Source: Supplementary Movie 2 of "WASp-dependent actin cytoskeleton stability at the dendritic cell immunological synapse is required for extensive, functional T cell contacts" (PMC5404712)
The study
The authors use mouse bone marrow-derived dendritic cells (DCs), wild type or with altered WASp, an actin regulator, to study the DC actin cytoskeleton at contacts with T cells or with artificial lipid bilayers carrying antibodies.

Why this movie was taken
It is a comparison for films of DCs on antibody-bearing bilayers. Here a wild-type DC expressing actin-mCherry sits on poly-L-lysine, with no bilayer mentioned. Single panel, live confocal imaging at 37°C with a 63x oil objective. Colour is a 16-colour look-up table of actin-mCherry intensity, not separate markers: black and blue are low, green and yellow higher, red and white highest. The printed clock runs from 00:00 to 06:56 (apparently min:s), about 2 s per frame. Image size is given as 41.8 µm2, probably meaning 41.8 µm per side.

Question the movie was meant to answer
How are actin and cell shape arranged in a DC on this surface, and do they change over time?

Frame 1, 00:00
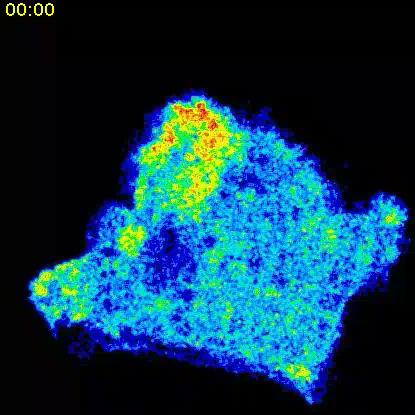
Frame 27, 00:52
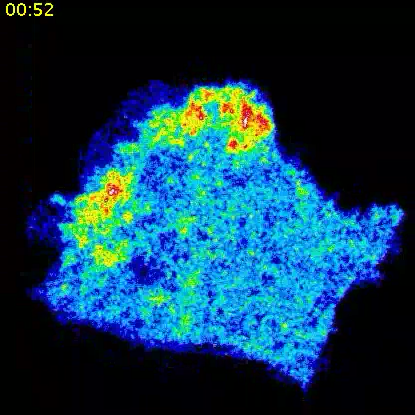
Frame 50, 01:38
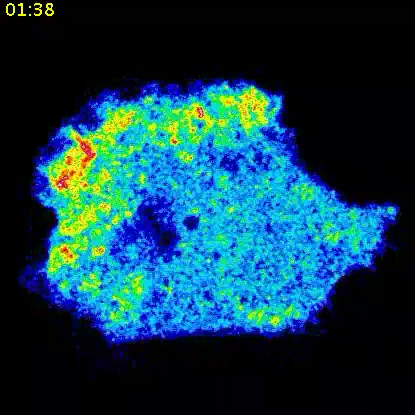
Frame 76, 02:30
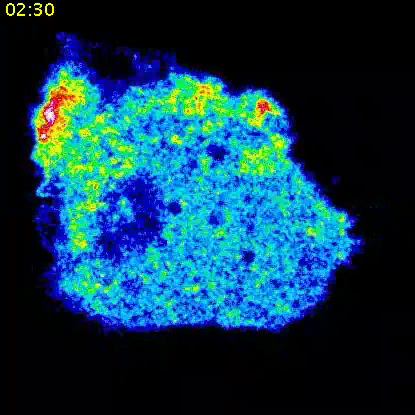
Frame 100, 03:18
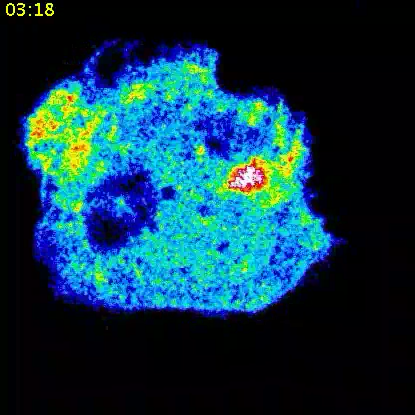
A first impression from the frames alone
One dense actin focus seems to travel along the cell perimeter and build the leading corner. Frames show: the densest flank actin starts as a small patch above the lower side corner. It is higher on the flank at 00:22 and 00:46, near the shoulder at 01:34-01:58, and in the upper corner at 02:22-02:30. By eye this is about 12-14 µm in about 150 s, roughly 5 µm/min, and the edge bulges out beside each successive position. The notes describe separate foci merging; a continuous path suggests a lateral actin wave. Established: self-propagating Arp2/3/WAVE waves travel along leukocyte edges at broadly similar speeds. Inference: the front is positioned by a travelling wave rather than by fixed adhesion or external signals. Gaps between sampled frames leave room for unrelated foci appearing in sequence.

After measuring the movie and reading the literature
Actin hotspot handed along a crawling cell's flank
In one crawling mouse dendritic cell the brightest actin position moves about 15 µm up the flank in 2.5 minutes, mostly as short-lived patches taking over from one another, and the film does not show that this actin drives or positions the front.

Two tests limit this report. Whether the bright actin is one object or a relay depends on scale: 11 of 12 linking settings give no track along the whole path, 1 of 12 does, and low thresholds connect start to end. And the film does not establish whether edge or actin moves first.

The path is real in this one cell. A wild-type dendritic cell crawls up and left on poly-L-lysine, then shrinks and rounds. Its brightest flank actin moves 14.7 µm in 150 s, 5.9 µm/min. A little under half of that is the cell moving; about 8.5 µm remains in the cell frame.

At the main setting the path is a succession of patches. Of 20 tracks, 3 rise more than 1 µm, the longest by 3.2 µm (frames 47-66), and jumps above 1 µm carry 57% of upward progress. Other patches appear below the start. Texture inside the bright zone shifts a median of one pixel per axis in 10 s, where carried material would need five and eight; an injected shift was recovered at 20 of 21 points, and deep cytoplasm does move with the cell. Frame 58 and the corner at frames 67-70 are exceptions. So for most of the path actin is not carried; it is assembled and lost locally, which cortical half-lives near 1.6 s allow (source Figure 2).

That much fits either a travelling polymerisation wave or front-renewing adhesive actin. The wave idea is therefore partly supported, but its causal half, that the wave positions the front, is not shown. Newly covered ground becomes dense after a median of 20 s, but actin merely lying 1.0-1.5 µm inside the edge would give 16-24 s. Velocity peaks first at 7 of 12 edge angles. Edge speed is higher before than after 16 of 18 patch births (null 10.6, p = 0.035 for the mean difference, births not independent), yet is not unusually high beforehand (p = 0.2).

I favour renewal of a dense actin zone behind an advancing edge, described as podosome clusters in dendritic cells and macrophages (PMC3037472; lifetimes in PMC1885947). Podosome identity is untested. Actin waves in dendritic cells and neutrophils are already known (PMC10332813).

The paper calls this only 'a migrating DC'. Figures 1-4 and the supplement's legends do not plot it. The path is absent in 2 of 2 other films, whose cells barely move, so that is no fair test. One cell, one plane, no markers.

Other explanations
(1) Self-propagating actin (WAVE/Arp2/3) wave along the edge, about 30%. For: non-material propagation, diagonal band at 5-7 µm/min, connected at low thresholds, 1 of 12 settings gives one track, f47-66 moves continuously. Against: 3 of 20 patches rise more than 1 µm; patches also appear below. A wave made of stationary patches is not separable from the best explanation without WAVE imaging. That it positions the front is unsupported, but not refuted. (2) Coherent fold carried along the whole flank, about 5%: texture does not move with it, except at about f67-70, when the corner patch slides outward up to about 6 µm/min. (3) Whole-cell movement and turning shape alone, about 5%: explains somewhat under half the displacement; about 8.5 µm stays. In the polar kymograph the late phase (after about f60) holds a nearly constant angle. (4) Focus, thickness or display, about 5%: patches are local and few display-white pixels were counted, but thickness is untested.

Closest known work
Nearest opened: PMC3037472 (passages), WASP review: DC and macrophage podosome clusters renew at the front and dissolve at the rear behind the leading edge. Same: renewal behind an advancing edge. Differs: identified podosomes; no handover along a flank. PMC1885947 (passages): podosome lifetimes and polarity in migrating DCs; no flank relay in the passages read. PMC10332813 (passages): review citing actin waves in DCs (Stankevicins 2020, PNAS; not found in my search, not read), Hem-1 waves organising neutrophil fronts (Weiner 2007) and lateral protrusion waves; same class as the reader's proposal, with markers and models this film lacks. PMC3206032 (passages): ventral actin waves at 1.61 ± 1.06 µm/min with substrate-stationary speckles, away from edges, in U2OS cells. PMC5062568 (abstract only): correlated actin flow patterns through podosome clusters. Left as new: only a measured flank path in one DC.

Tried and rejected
Withdrawn: my earlier claim that the edge leads dense actin by 20 s. Pixel arrival cannot give a negative lag, and depth alone gives 16-24 s at 1.0-1.5 µm. Peak order is split 7 to 5 and detrended correlation is weak. Raw velocity correlations share slow trends and oblique-edge geometry; not used. Arc-length kymograph distorted by contour folds; not used. First texture search hit its ±10 px limit at f67-70; repeated at ±16. 3D connectivity is threshold dependent. Lower-flank downward slope (6.5 µm/min, r = 0.74, 11 rows) is weak and not used as proof of two-way spread.

